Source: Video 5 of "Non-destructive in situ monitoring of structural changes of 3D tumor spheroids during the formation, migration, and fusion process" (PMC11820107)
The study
The authors built a low-cost device, a first-surface mirror on a 3D-printed holder inside a petri dish, so that an ordinary inverted microscope can image 3D tumor spheroids from the side (x-z plane) as well as from below (x-y plane). They use it to follow spheroids of the human prostate cancer line DU 145 in several assays.

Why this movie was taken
It is the side-view record of the migration assay. A spheroid grown for 7 days from 1×10⁴ DU 145 cells in an agarose micro-well was moved onto a petri dish in culture medium. No drug or immune cells are mentioned for this assay. Imaging is transmitted light with no fluorescent marker; grey levels reflect only how much light passes. Single panel, dish surface seen edge-on, up is away from the dish. The paler copy below the spheroid at the start is not explained in the paper; it may be a reflection. Labels give time in ranges (the last is 42–48 h); frame interval not stated. Scale bar 100 µm, printed at the start.

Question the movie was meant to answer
Seen from the side, do the height and outline of a spheroid and its contact with the dish change over time, and if so, how?

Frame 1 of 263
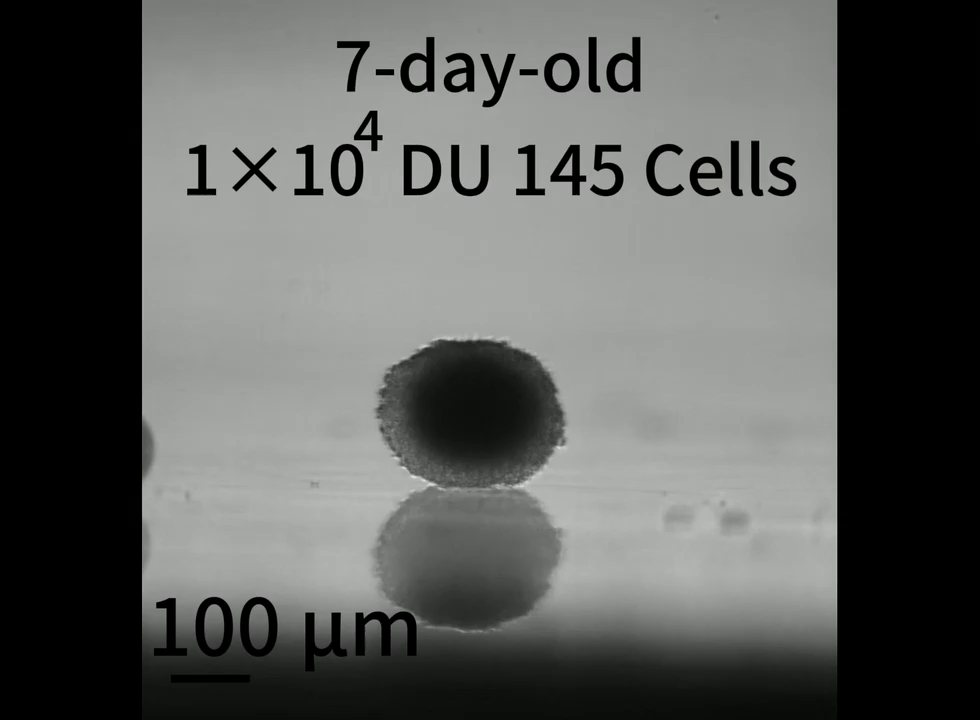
The spheroid is a compact ball of DU 145 prostate carcinoma cells. These epithelial cells are known to hold to one another through cadherin-based junctions and to a surface through integrins, while actomyosin at the periphery works like a surface tension that keeps the aggregate rounded. Agarose offers integrins almost nothing to grip, so in the micro-well cell–cell cohesion dominated. The dish changes that balance: if its surface, with proteins adsorbed from the medium, supports adhesion, basal cells can attach, extend lamellipodia and crawl outward, drawing the mass down like a wetting drop. The side view tests whether spreading costs the spheroid height.

For now the spheroid is still in its cohesive, rounded state. It is roughly 240 µm wide and 190 µm tall, slightly flattened, and its sides curve inward to a base only about half its width, with no skirt of migrating cells along the dish. So it rests on the surface, and any attachment is too early to show. Individual cells roughen its rim but remain bound to it. The opaque centre mostly reflects the long light path through packed cells; a hypoxic or necrotic core is possible after seven days, but transmitted light cannot establish it.

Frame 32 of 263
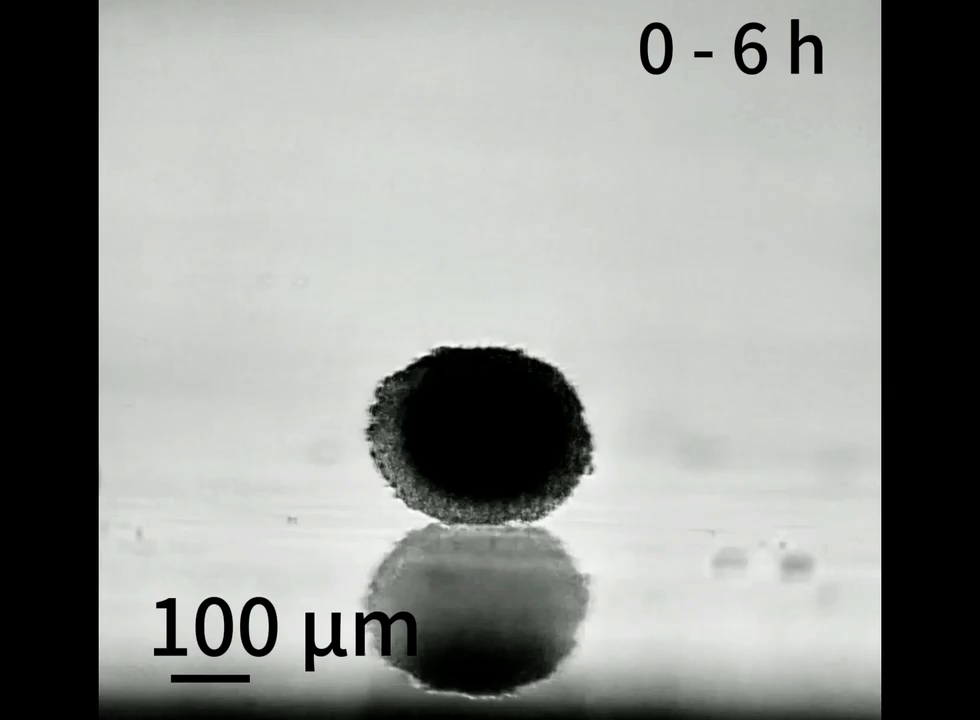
The spheroid has no measurable change to report yet, because this picture is the opening image again, enlarged about 1.2 times and with stronger contrast. The cell bumps around the rim, the underside and the debris on the dish all match one for one, whereas living surface cells would have shifted at least a little. So only one starting state is recorded: a rounded aggregate about 0.8 times as high as wide, on a base a little under half its width, with cell–cell cohesion and probably cortical tension outweighing any pull from the dish.

The larger size is neither swelling nor proliferation, and the darker core comes from the contrast change and gives no evidence of cell death. No cells extend along the dish. Integrin contacts could be forming beneath the base, but this view cannot resolve them. One correction: the printed scale bar did not grow with the image, so my earlier 240 × 190 µm is uncertain; proportions are safer.

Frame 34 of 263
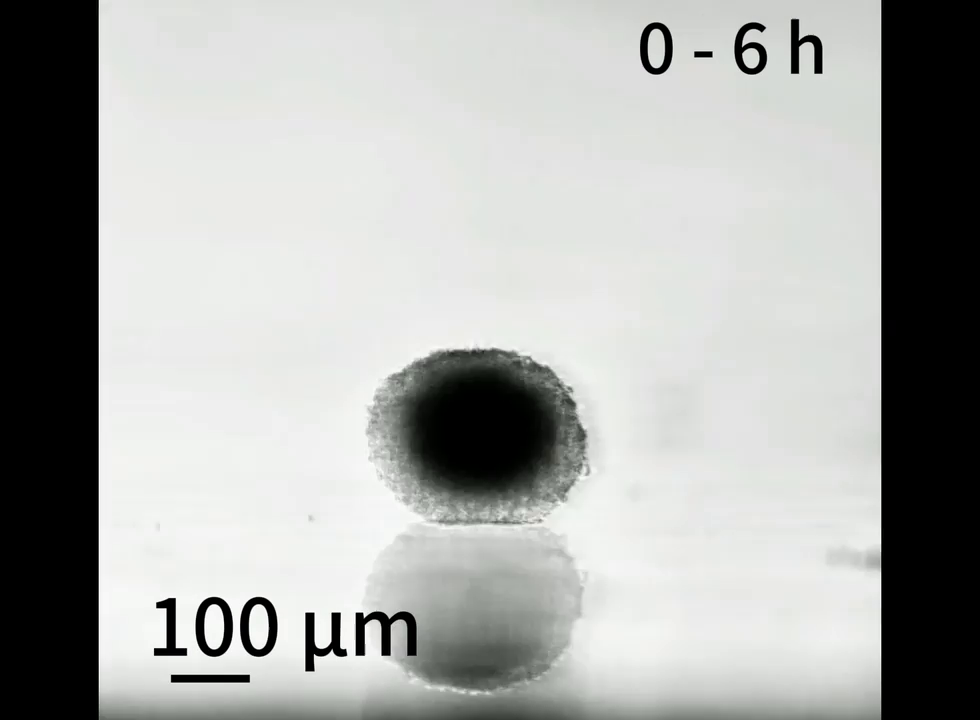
The spheroid may be starting to settle onto the dish. Its underside, rounded and ragged before, now meets the surface along a straighter line, and the contact has widened from somewhat under half of the spheroid's width to slightly over half. Basal cells making integrin contacts and flattening against the substrate would produce this, as would a soft aggregate sagging under its own weight. The brighter, sharper image also makes the base easier to trace, so the widening is tentative until later frames confirm it.

Cohesion still governs the rest of the aggregate: height and width change by only a few percent, the flanks still curve inward, and the cell bump stays on the same flank. No cells crawl out along the dish, so migration has not visibly begun. The paler rim and smaller-looking core accompany a brighter background, and do not show that cells loosened or the core shrank.

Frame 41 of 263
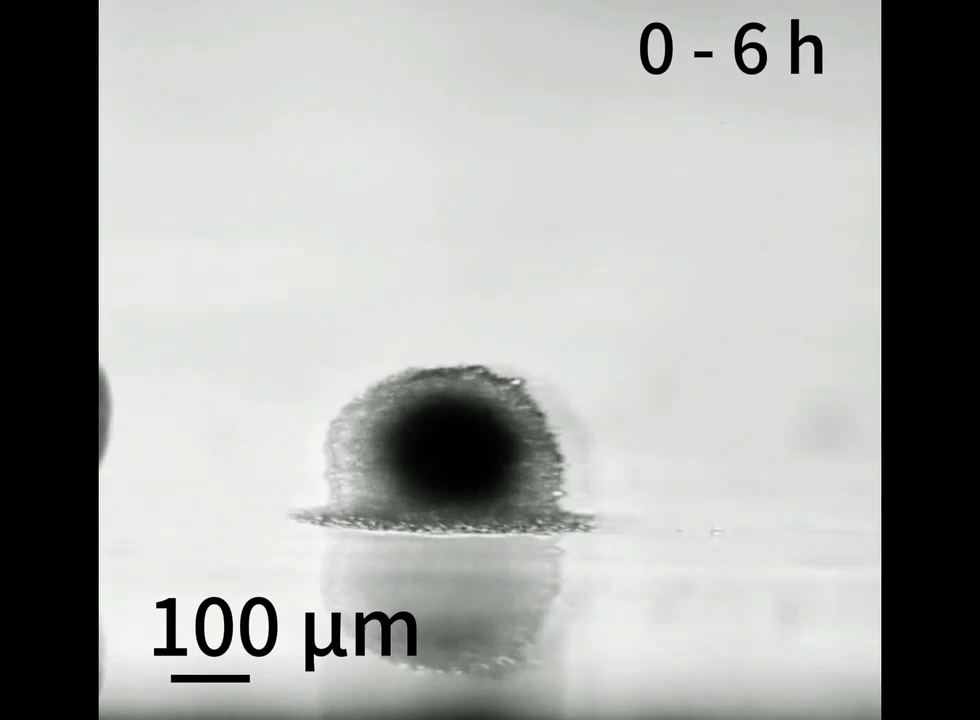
The basal cells have attached and begun to crawl, which confirms the widening I called tentative. The contact first broadened beneath the curved flanks to almost four-fifths of the body's width. Cells then passed beyond the body on both sides as a thin, granular skirt, making the contact roughly 1.3 times the body's width and about 2.5 times its previous length, still within 0–6 h.

Height has fallen only slightly and the body has widened by less than a tenth, so passive sagging alone explains this poorly. More likely, integrin adhesions and actin-driven lamellipodia pull cells outward, like the monolayer precursor film that spreads from other cell aggregates on adhesive surfaces [PMC5691206]; neither is resolved here. The skirt looks about a cell or so thick and stays continuous with the base, suggesting that neighbours remain joined.

Above it, cohesion still holds a dome, though its lower flanks are now nearly upright, consistent with the base drawing them outward. Proliferation is unlikely to extend a sheet this quickly.

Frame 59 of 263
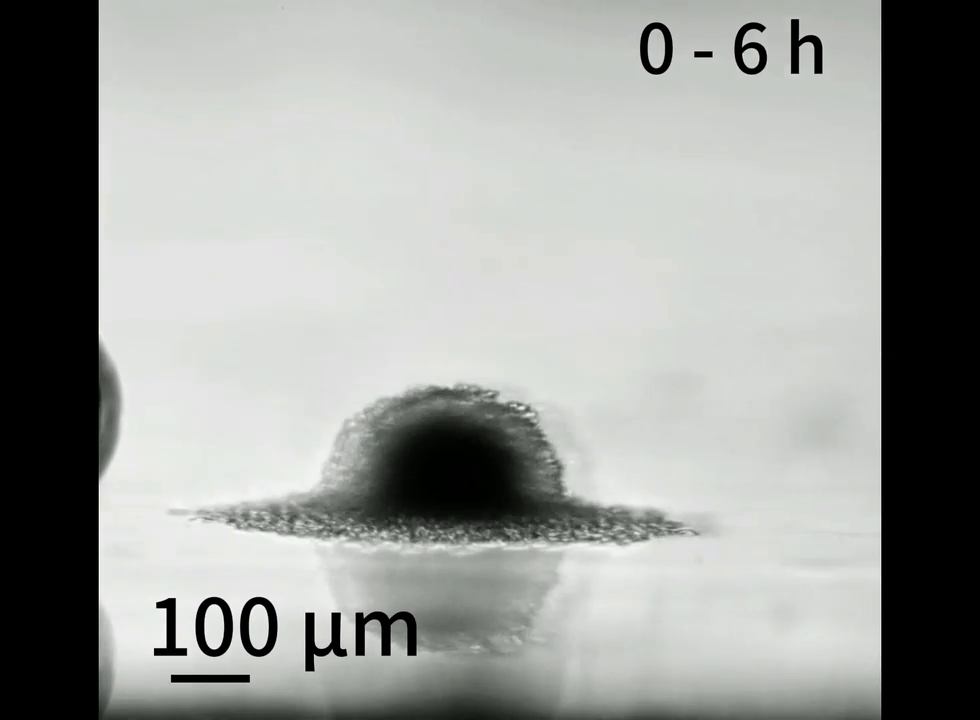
The spheroid is feeding a spreading sheet: cells leave through its base and crawl outward as the dome above shrinks. The skirt has reached about 1.7 times its previous span, or just over twice the body's width, advancing similarly on both sides. The advance was fastest mid-interval and slower at the end. Meanwhile the dome lost roughly a tenth of its height without widening at its base, and its shoulders narrowed. Sagging should bulge the flanks, so this favours active outflow of cells, probably driven by lamellipodial traction at the sheet's edge.

The flanks now curve outward into the sheet, suggesting that cohesion passes this pull to cells above. The opaque core has come down to the base, as expected if the mass settles while cells leave from below, though the nearer sheet may hide its lower edge.

The sheet remains continuous, so cells seem to migrate collectively. One caution: its nearer half is now visible, so the view is slightly oblique and my earlier one-cell thickness is uncertain.

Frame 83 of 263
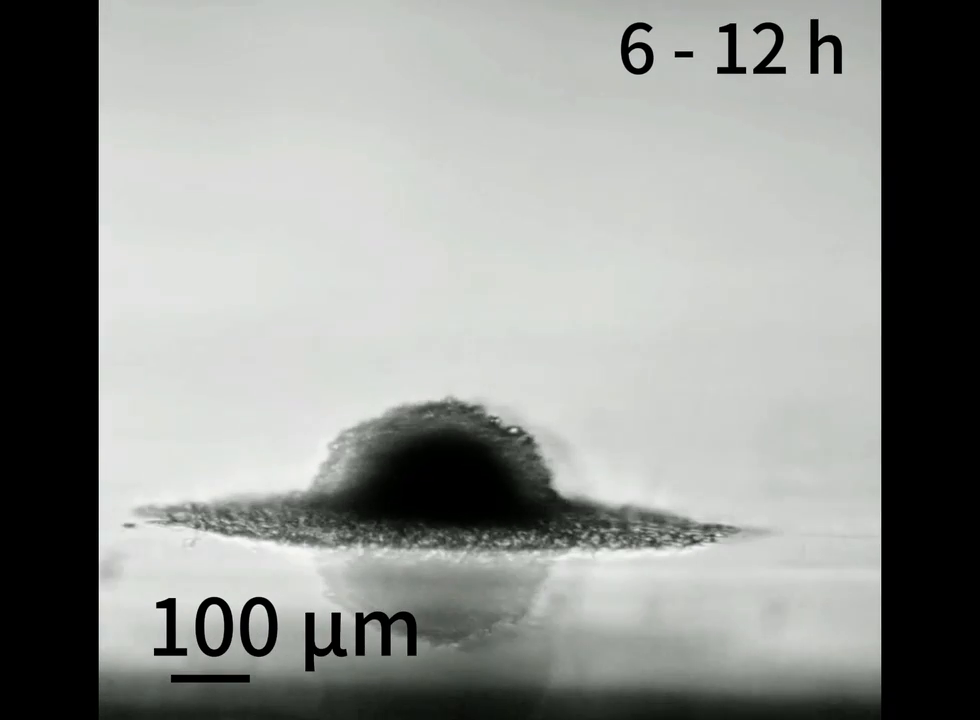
The spheroid keeps turning height into area, but more slowly. Its sheet barely advanced at first, then gained about 15% in span on both sides, reaching roughly 2.5 times the dome's width late in the 6–12 h window. This matches continued lamellipodial crawling at the margin. The slowdown is real in time if playback is even: the previous gain was about 70% within one 6 h window. A longer perimeter to extend and resistance to cells flowing out of a cohesive dome could both contribute.

The dome lost about another tenth of its height while its base hardly widened, so outflow still fits better than sagging. The paler copy shortens in step, supporting both reflection and a real height loss. Steep flanks have become sloping shoulders, as if cells drain from the sides as well as the base. A dark collar tapers from the dome into the sheet. It could be several cell layers thinning outward, or the far half of the thin sheet seen nearly edge-on and out of focus.

The opaque core is lower and broader, suggesting that the dense interior is flattening too, though slightly dimmer light exaggerates this. The sheet remains continuous; one speck beyond its edge could be a detached cell or debris.

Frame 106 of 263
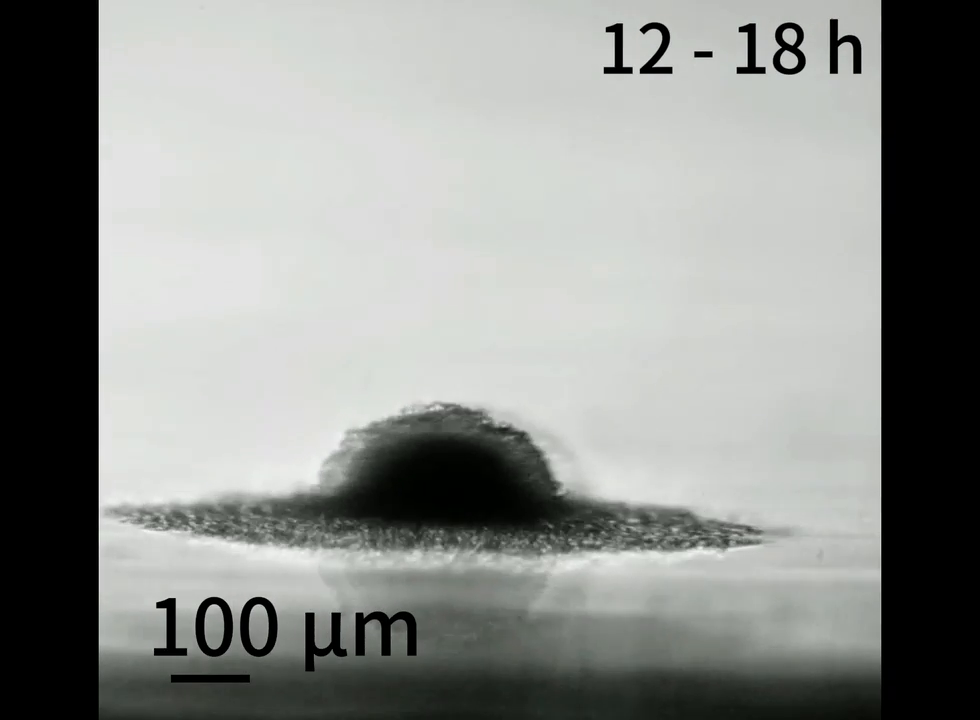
The cell sheet is still crawling outward, but the spheroid now gives up little height. The sheet gained about 9% in span, on both sides, to about 2.7 times the dome's width, compared with 15% over a similar number of frames before. The advance is gradual, and the front stays a continuous thin wedge, consistent with lamellipodial traction at the margin and intact cell–cell junctions behind it.

If the sheet is roughly circular, its area rose by almost a fifth, while the dome lost only a few percent of its height and hardly changed in width. Outflow from the dome probably continues, but thinning of the collar and flattening of cells within the sheet could supply much of the new area. Division may contribute over these hours, though none is resolved.

The dense core has barely changed, so cohesion still keeps a multilayered dome. The speck beyond the margin is no longer distinct now that the sheet has reached its position, leaving its identity open. The fading paler copy no longer provides an independent height check.

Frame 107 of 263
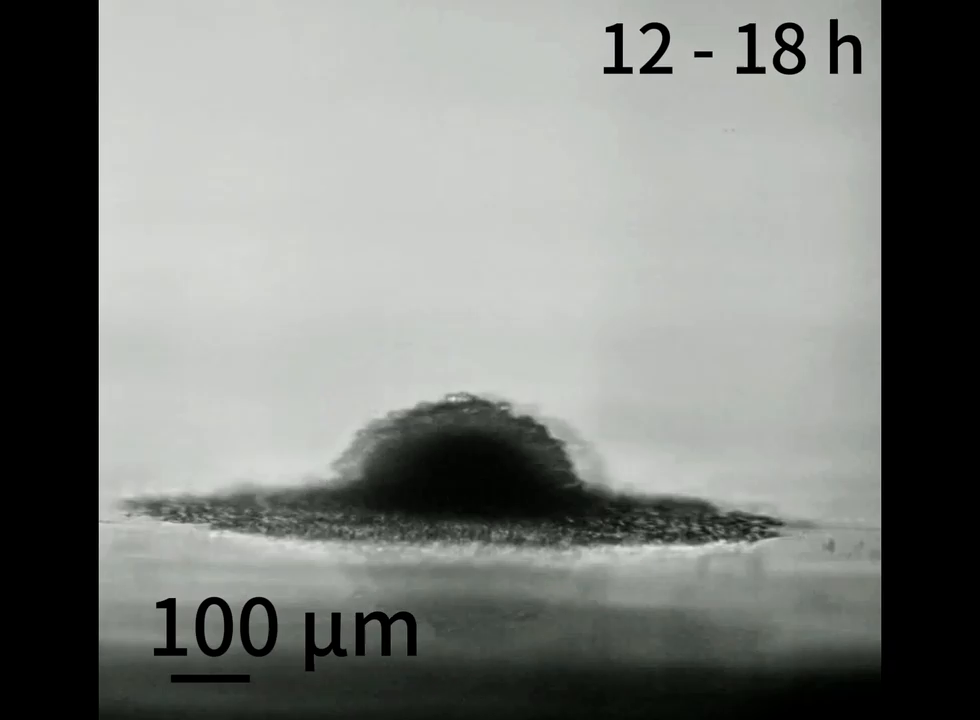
The spheroid and its sheet did not visibly change over this single frame step. Dome, dense core and both sheet margins all shift the same way by similar amounts, including away from the dish plane, so this is the view being repositioned and not the aggregate crawling. Collective migration would have to carry both margins and the dome together in one step, whereas earlier each margin advanced gradually away from a stationary dome.

Measured against itself, the sheet still spans about 2.7 times the dome's width, and the dome's height and sloping shoulders agree to within a few percent. The cells therefore remain one cohesive, attached mass, with the dome seated at the same place on its sheet. The slightly different texture of the sheet and the greyer core margin come with dimmer light and probably altered focus, so they do not show cells elongating or the core loosening.

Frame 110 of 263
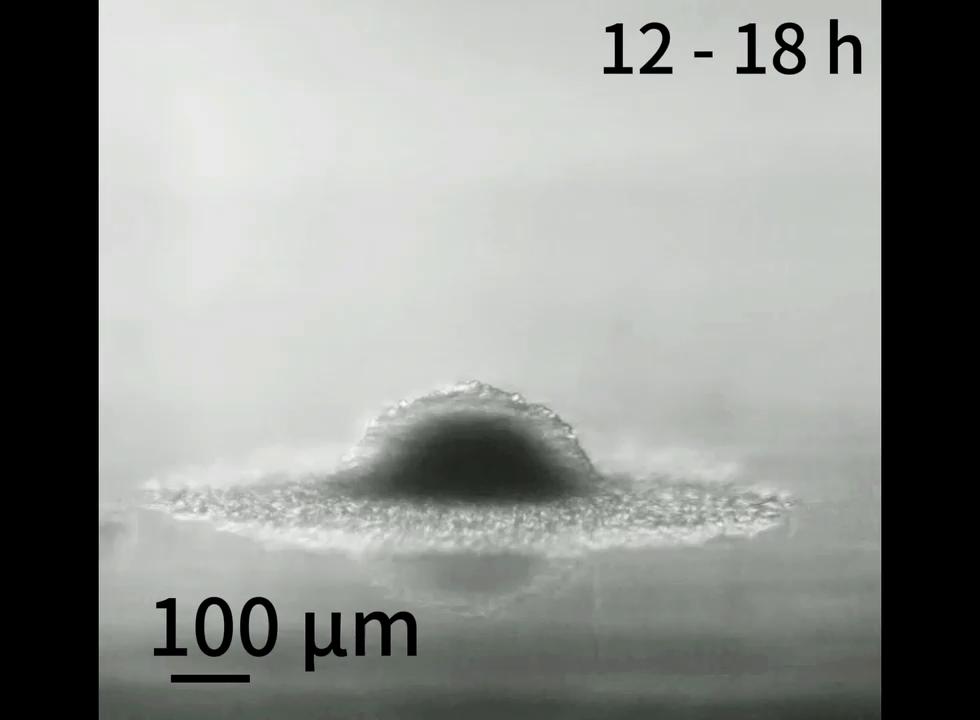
The spheroid and its sheet keep the same architecture: a cohesive, multilayered dome seated on a continuous layer of attached cells. The sheet still spans about 2.6 times the dome's width, and dome height and width differ by only a few percent, within the uncertainty of tracing. The sheet and dome turn paler together between nearly consecutive frames, with a small shift of the view. This marks a change in lighting, focus and probably viewing angle, not cells thinning or the core loosening.

The new view does clarify the tissue. The sheet passes much more light than the dome's dense interior, as expected if cells have spread into a thin layer while many remain stacked at the centre. More of its nearer surface shows, with a granular texture and no obvious gaps, which fits collective spreading. The dark collar beside the dome is much less distinct in this light, so its darkness cannot be used to count cell layers.

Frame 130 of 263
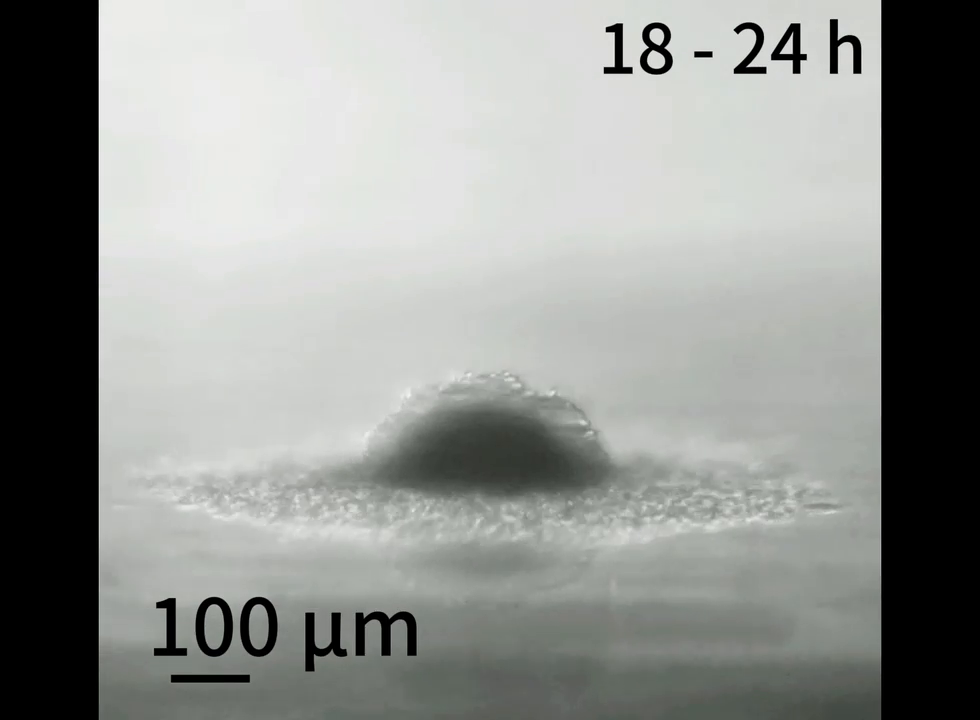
The sheet's margin has sent out a leading cell while the dome above it holds its height. A spindle-shaped cell, lying within one edge of the sheet earlier in the 18–24 h window, moves outward until a narrow gap separates it from its neighbours. It now sits about a cell length ahead, possibly a leader still tethered by fine processes, or a cell that has loosened its junctions.

This cell accounts for most of the apparent advance. Measured to its tip, the span has grown by 7–8%, to about 2.8 to 2.9 times the dome's width. The continuous sheet itself gained only a few percent at most, at its other, fainter tip, and its edge behind the leading cell did not advance. So collective spreading has slowed. Dome height and width stay within a few percent, so any further outflow from it is small.

The sheet's coarser texture would fit larger, flatter cells, but softer focus could produce it too. The dome's surface has become more uneven, with small cell bumps on one shoulder, suggesting local rearrangement. The paler core accompanies lower overall contrast and does not show internal loosening.

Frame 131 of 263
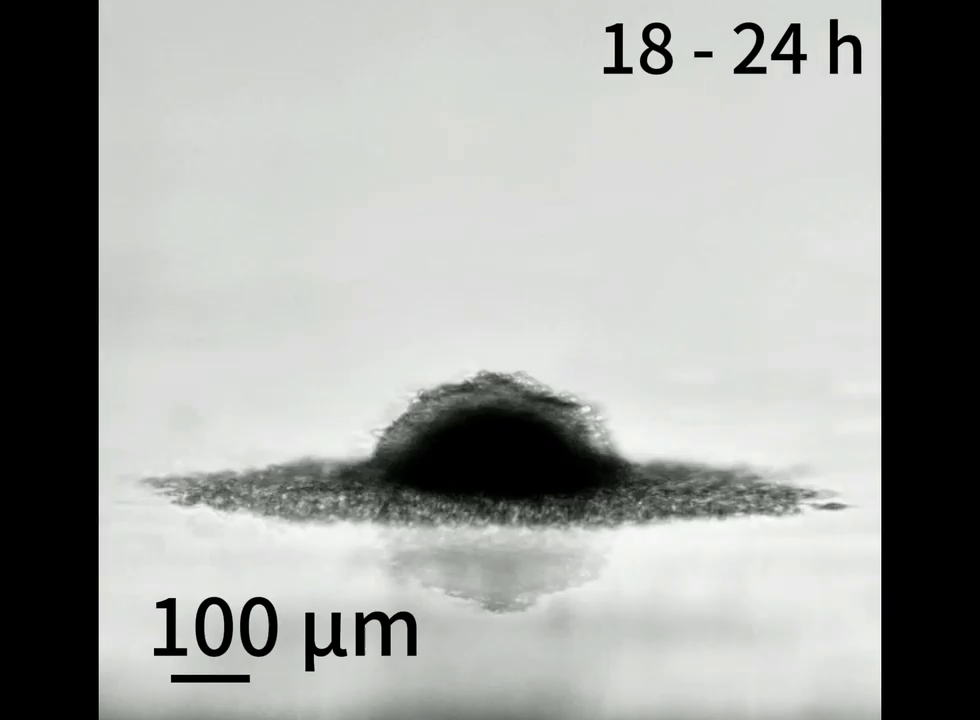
The spheroid shows no clear biological advance over this single step: it is still a cohesive dome on a continuous attached sheet. Measured to the leading cell, the sheet spans about 2.8 times the dome's width as before, and the dome's height is unchanged. The abrupt darkening of core and sheet comes with changed lighting and a slightly more edge-on view, not cell death or compaction.

The new contrast strengthens several readings. The spindle-shaped cell ahead of one margin persists with a gap behind it, so it is a real cell or very small group, although fine links to the sheet may be unresolved. Small cell bumps also remain on the same shoulder, which supports local rearrangement at the dome's surface. The paler copy has returned as an inverted match of the dome, which supports reflection and puts dome height near half its width, against 0.8 at the start.

The shoulders look straighter and the top more peaked, possibly because cells are draining from the flanks, but the altered view could do this too.

